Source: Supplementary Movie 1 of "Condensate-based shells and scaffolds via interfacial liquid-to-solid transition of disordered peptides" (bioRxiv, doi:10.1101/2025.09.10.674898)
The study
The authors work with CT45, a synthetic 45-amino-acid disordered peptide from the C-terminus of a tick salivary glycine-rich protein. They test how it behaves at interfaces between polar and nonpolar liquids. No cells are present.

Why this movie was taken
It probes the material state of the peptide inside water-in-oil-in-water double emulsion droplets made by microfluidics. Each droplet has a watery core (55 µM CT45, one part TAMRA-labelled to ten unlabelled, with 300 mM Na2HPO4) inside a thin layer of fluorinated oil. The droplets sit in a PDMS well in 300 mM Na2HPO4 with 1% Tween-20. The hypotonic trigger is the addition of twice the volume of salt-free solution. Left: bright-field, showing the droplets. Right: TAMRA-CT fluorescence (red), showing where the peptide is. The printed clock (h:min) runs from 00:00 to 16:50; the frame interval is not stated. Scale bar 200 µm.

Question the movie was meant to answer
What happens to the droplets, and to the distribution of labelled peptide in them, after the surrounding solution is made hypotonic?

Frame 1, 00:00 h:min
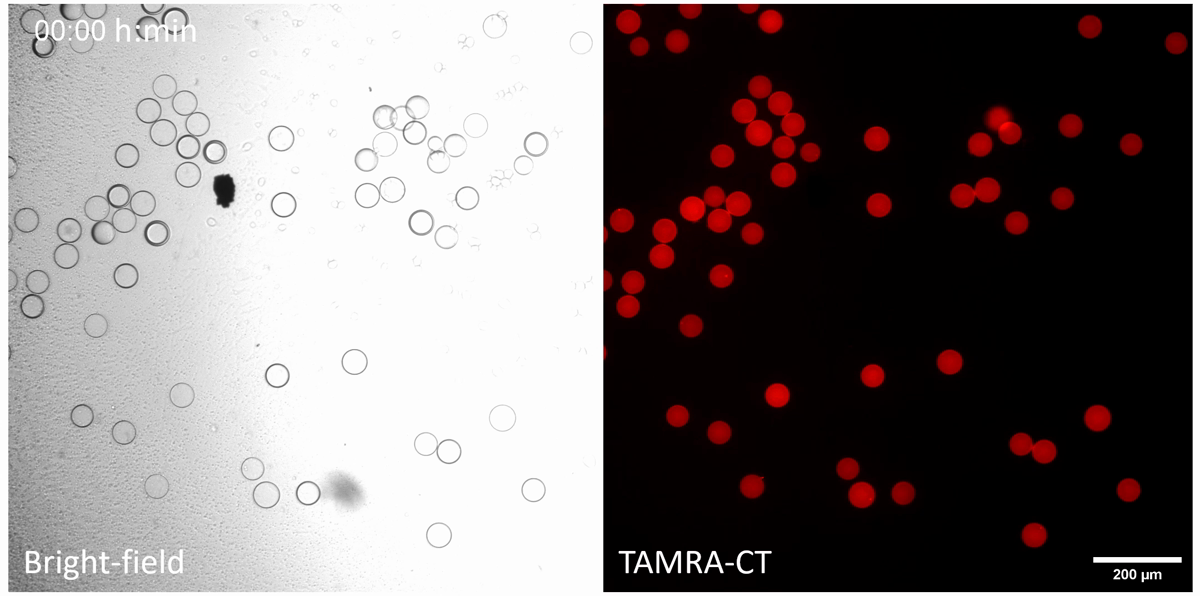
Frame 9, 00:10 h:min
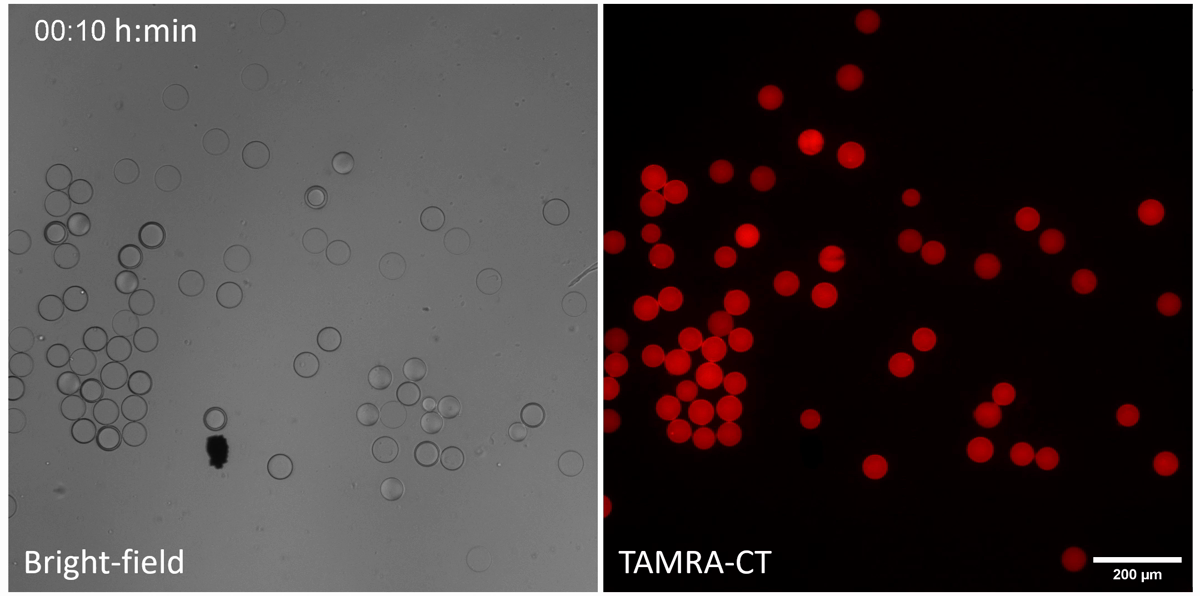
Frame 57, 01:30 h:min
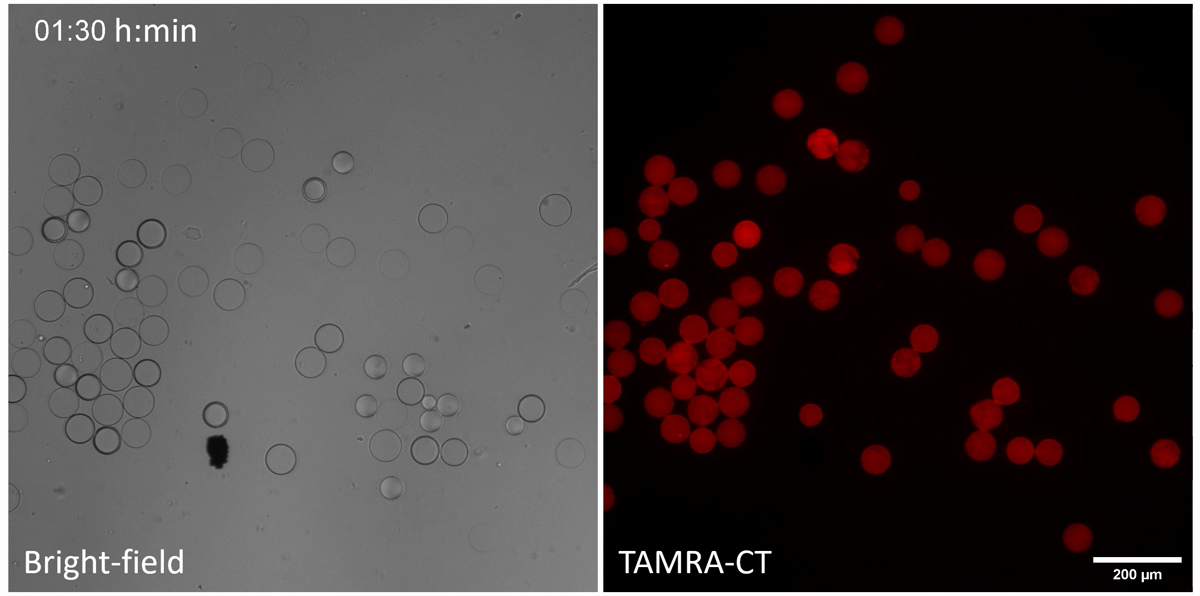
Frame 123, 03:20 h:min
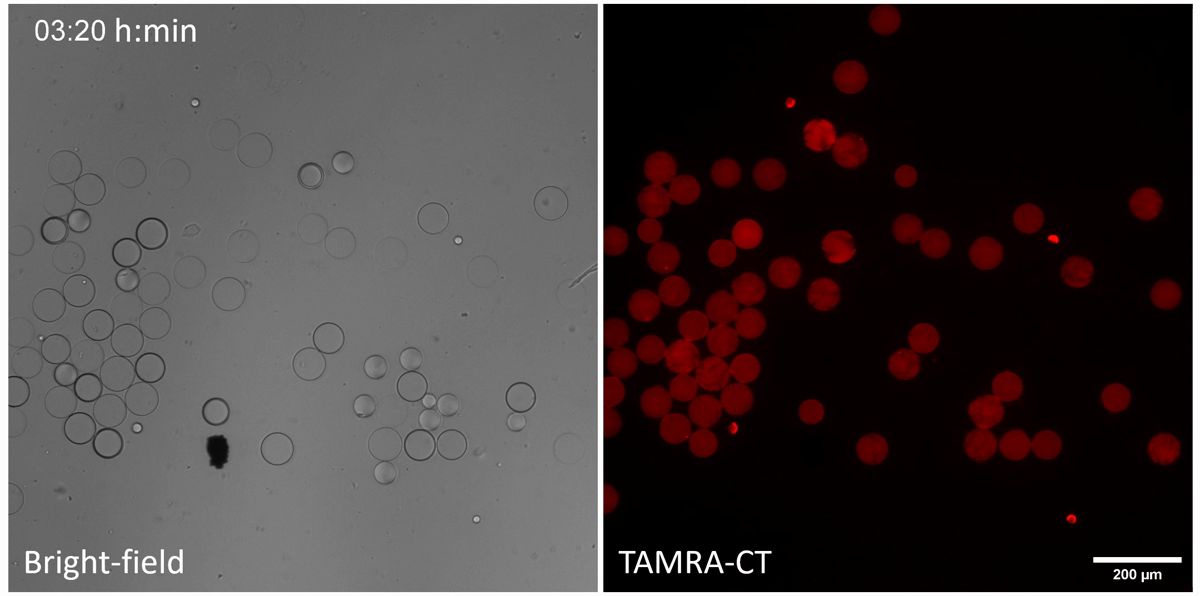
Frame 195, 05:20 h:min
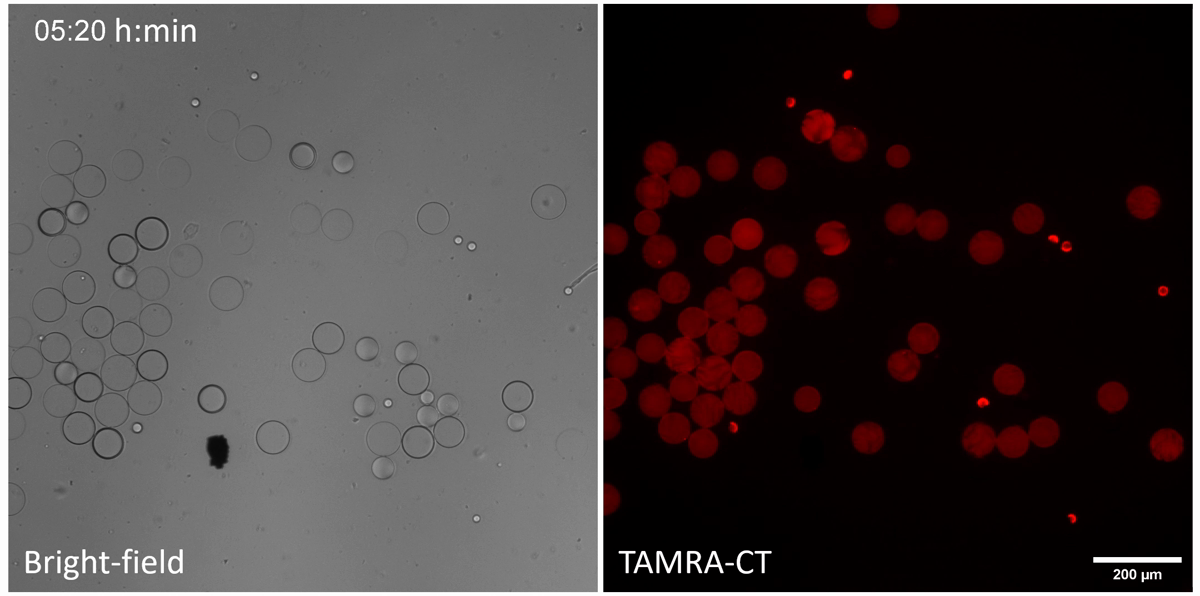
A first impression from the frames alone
The droplets carrying most label crack first, before measurable swelling. Seen: at 00:10, with droplets still about 55 µm wide, the two droplets already showing gaps are among the brightest in TAMRA-CT. A third bright droplet in the cluster shows curved lines by 00:50, while most dimmer neighbours still look even. The bright dark-rimmed droplet is an exception and stays smooth. Inference: a thicker or denser CT45 film may be more brittle and fail at very small strain, or may already be stressed by its own ageing or contraction before dilution. The background does not explain why cracking should precede swelling.

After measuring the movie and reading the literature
Small droplets rarely crack; brightness adds little
Two bright droplets show torn peptide films ten minutes into the movie, but droplets had already begun to swell by then, and among 49 droplets brightness adds no detectable effect once size is accounted for, mainly because the smallest droplets hardly ever show cracks.

What could not be tested comes first. No undiluted control of the same age, no focal stacks over time and no other peptide concentration exist, and no droplet was followed across the trigger. The cause of early cracking is therefore open.

CT45 forms a solid film inside oil-coated water droplets, and the film breaks when the droplets take up water. The first reader saw that the earliest broken films were in the brightest droplets, and thought they broke before swelling.

The broken films are real. At 00:10, the first image after the trigger, 2 of 51 droplets have dark gaps that later open widely. They rank 2nd and 6th in brightness. The third named droplet is smooth then and crosses threshold at 00:30.

The timing claim fails. Mean diameter was already 3-4% larger at 00:10 than at 00:00, at three edge thresholds; the median rise was 6%. The field moved, so this compares populations. No clear crack was seen in about 50 droplets at 00:00.

The brightness claim is weak. By 00:30, 6, 4 and 1 of 17 droplets had cracked in the bright, middle and dim thirds, so the trend the reader saw exists (rho -0.36, n=49). With size held fixed it is -0.16 (p=0.26); without the two earliest droplets, -0.04. An earlier, speck-sensitive score did keep a brightness effect (-0.34, p=0.014).

Size separates droplets better: 1 of 17 smallest cracked visibly by 03:20, against 31 of 34 others. The bright smooth exception has a small core and a thick oil rim, and slow swellers crack later. Rescaling all droplets to equal resolution keeps the size link overall. Among the 37 ordinary-sized droplets, however, it is no longer significant after rescaling, and brightness is about as strong. So I claim only that small droplets rarely crack visibly, and that brightness has no demonstrated effect of its own.

Two cautions remain. Cracks almost vanish in the middle plane of a droplet (Movie 2; Figure 3f), so onset means first visible. Movie 2 shows no link with size or brightness in 15 droplets. The two earliest droplets are of average size; a heavier film or damage during liquid exchange could explain them, and two droplets cannot decide.

The paper reports cracking by swelling and plots diameter at 0 h and from 1 h onward; in what I read it gives no onset per droplet. Cracking beyond a critical strain is known (PMC4034009). What is left as new is a modest spread in onset between droplets.

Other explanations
1. Denser or thicker film is more brittle and fails first (the first reader). For: k3 and k21 are bright (p=0.0095, n=2, post hoc); the brightest third leads by 00:30 (6, 4, 1 of 17); first crackers by 00:30 are brighter (166 v 152, p=0.0104, n=11), but they are also larger (p=0.0011). Against: no detectable effect with size fixed (p=0.26); the brightest droplet is smooth at 03:20; dim k23 (127) cracks by 00:20. As a population rule about 15-20%, not excluded; as an account of k3 and k21 about 35%. Brightness mixes core and film dye, so film density was never measured.

2. Ageing or contraction stress before dilution. Against: 0 of about 50 droplets clearly cracked at 00:00; the high scores were overlapping or blurred droplets or one with a bright speck, and the three brightest (212, 202, 196) were smooth. About 5%. It cannot exclude hidden stress; no undiluted control exists.

3. Mechanical damage during liquid exchange, when the field moved. For: only 2 of 51 show gaps in the first image after it. Untested, because the interval was not imaged. About 35% for k3 and k21.

4. Focal-plane bias: cracks are almost invisible at the equator (Movie 2, Figure 3f), so 'first visible' is not 'first formed'. Certain to contribute, and it weakens every onset result, including size.

5. Saturation or vignetting. Against: no saturation; brightness unrelated to distance from field centre (rho -0.02).

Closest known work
Nearest: the source preprint 10.1101/2025.09.10.674898 (passages read). Same: swelling cracks CT45 shells; reinforcement changes crack number. Left as new: only the per-droplet spread of first visible cracking and its link to size.
- PMC4034009, fragmentation of thin films (opened, passages). Same: cracks appear only beyond a critical strain. Differs: general model, no droplets.
- PMC11794139, tick GRP condensates and ageing (opened; no match for crack, brittle, shell or rupture). Same protein family; no interfacial shell fracture found.
- PMC7231318, osmotic swelling of double emulsions (search abstract only). Same: osmotic pressure tunes size and shell thickness. Differs: no protein film in the abstract.

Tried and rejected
- First segmentation merged a cluster; redone.
- First texture score counted bright specks as cracks (k19, k39); replaced by one clipping bright outliers. With that first score, brightness given size, sharpness and rim did predict onset (-0.34, p=0.014, n=51), against my reading; size did too (-0.45).
- Integrated label predicts onset (rho -0.58) but contains size by construction.
- Strain at onset from an assumed final swelling ratio of 1.38 is not independent; not used.
- Resolution control: size link survives over all droplets, not significantly among the 37 ordinary-sized ones.
- Movie 2 size correlation in 10 less saturated droplets (rho 0.72, p=0.019) is selected; over all 15 it is -0.06.
- Movies 4 and 5 are late z-stacks; no droplet statistics made.

